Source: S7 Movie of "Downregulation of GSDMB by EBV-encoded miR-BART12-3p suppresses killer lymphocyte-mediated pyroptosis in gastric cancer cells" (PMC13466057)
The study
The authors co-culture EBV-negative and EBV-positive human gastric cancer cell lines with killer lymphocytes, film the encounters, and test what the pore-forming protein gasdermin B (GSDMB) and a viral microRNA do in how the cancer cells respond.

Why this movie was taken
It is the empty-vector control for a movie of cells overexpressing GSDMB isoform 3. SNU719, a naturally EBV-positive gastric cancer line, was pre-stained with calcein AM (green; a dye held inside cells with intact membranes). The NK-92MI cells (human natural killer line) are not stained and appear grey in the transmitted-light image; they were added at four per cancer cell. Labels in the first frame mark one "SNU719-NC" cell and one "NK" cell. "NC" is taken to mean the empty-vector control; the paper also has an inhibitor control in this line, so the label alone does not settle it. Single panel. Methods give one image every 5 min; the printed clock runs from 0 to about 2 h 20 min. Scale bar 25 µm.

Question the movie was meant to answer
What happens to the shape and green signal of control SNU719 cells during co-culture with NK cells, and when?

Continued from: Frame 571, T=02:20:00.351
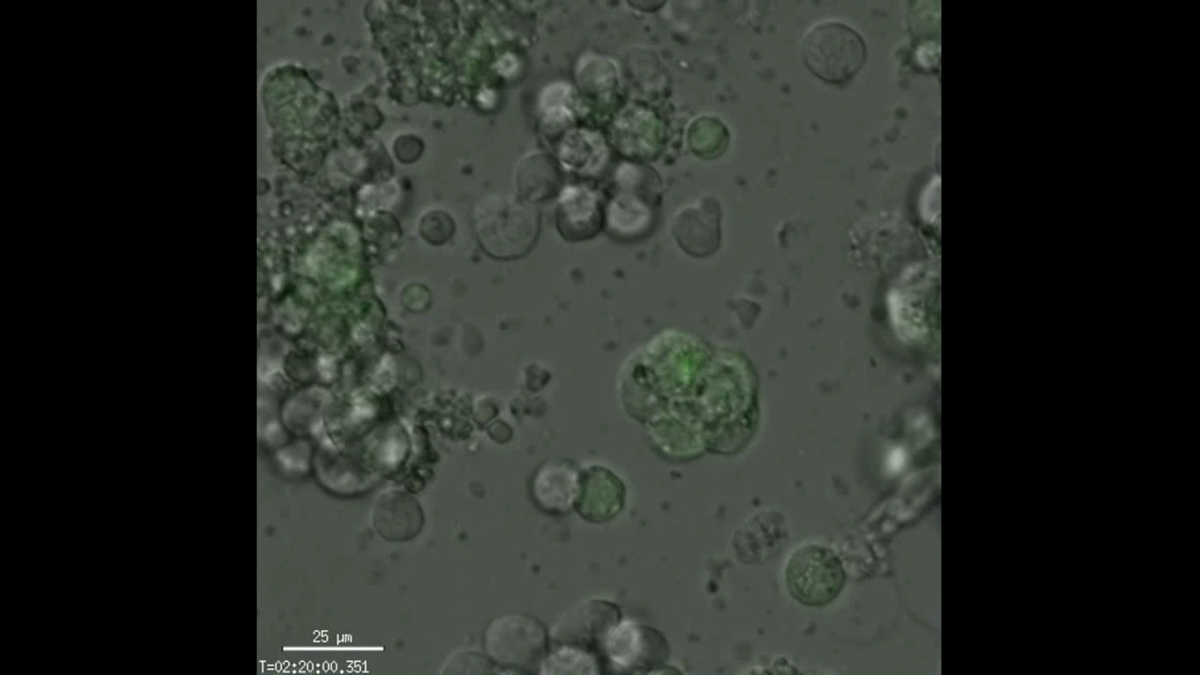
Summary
SNU719 cancer cells share the dish with NK-92MI killers that crawl, engage targets and probably deliver granules, though release is never visible. Calcein reports whether target membranes hold. The labelled killer reaches its target by about 10 min and, if the arrow follows one cell, then moves over its surface, so the contact looks mobile rather than fixed. For the first 40 min most targets change shape but stay filled; one small NK-crowded lobe in the lower-left cluster dims and frays from 10 min.

From about 45 min, NK-crowded targets fray, bleb and break into rounded, calcein-holding bodies. The labelled target's contacted lobe turns knobbly at 65-70 min and extrudes a sphere by 1 h 15 min. Its partner collapses near 1 h 40 min. Shrinkage with retained dye suggests granzyme-driven apoptosis. From about 1 h 55 min several dying targets lose dye, and pale, nearly dye-free balloons swell from two of them, probably secondary necrosis.

Killing is incomplete: the central cluster, with no visible NK contact, a rounded lower-right cell and a small NK-paired target keep their outlines, though dimmer.

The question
Attacked control cells mostly become lobed, knobbly and fragmented; swelling comes late and locally. Clear changes begin at about 45-70 min (1 h 10 min frame) and spread by 1 h 45 min. Calcein stays in many blebs and fragments, then falls in several targets from about 2 h to 2 h 20 min (final frame), against strong, steady dimming everywhere. Balloons about 15-20 µm wide with little or no dye appear at 1 h 55 min and 2 h 05 min.

In the companion movie of GSDMB isoform 3 cells, many targets instead push out faintly dye-filled balloons, the first by about 35 min. That fits earlier, commoner pore-type swelling, but one movie of each cannot prove it. The answer here is partial: shape and timing are clear for the labelled target, while dye loss is less certain because killers overlap targets, focus shifts and the untouched central cluster also fades. Without NK-free cells or inhibitors, endogenous gasdermin is not excluded.

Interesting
1. *Touching partners fail separately.* The labelled target's lobes deteriorate about 30 min apart. Each may need its own, perhaps cumulative, hits; killer T cells can kill solid-tumour cells by adding sublethal hits (PMC8410835). I am confident of the delay but not its cause, nor that these are two cells. Nuclear and membrane labels, with calcium and granzyme reporters, would test this.

2. *Sealed and leaky swellings differ.* The labelled target's sphere keeps calcein to the end while its parent fades, so it probably resealed. The late balloons elsewhere expand with almost no dye, as leaky membranes would. Gasdermin E can drive secondary necrosis (PMC5216131), but it is almost undetectable in SNU719 (PMC12735423), so another pore is likelier. I am sure of the balloons, less sure that each came from a cancer cell. Propidium iodide, a membrane dye, and loss of GSDMB or of the rupture protein NINJ1 would test this.

3. *Prolonged contact without death.* The small target stays filled beside an NK cell from about 35 min to the end. It could lack activating ligands, display inhibitory ones, resist granzymes, or have met an exhausted killer; it might even be a fragment. Its survival is clear, the reason is not. CD107a imaging, ligand staining or blockade, and fresh killers would separate these.

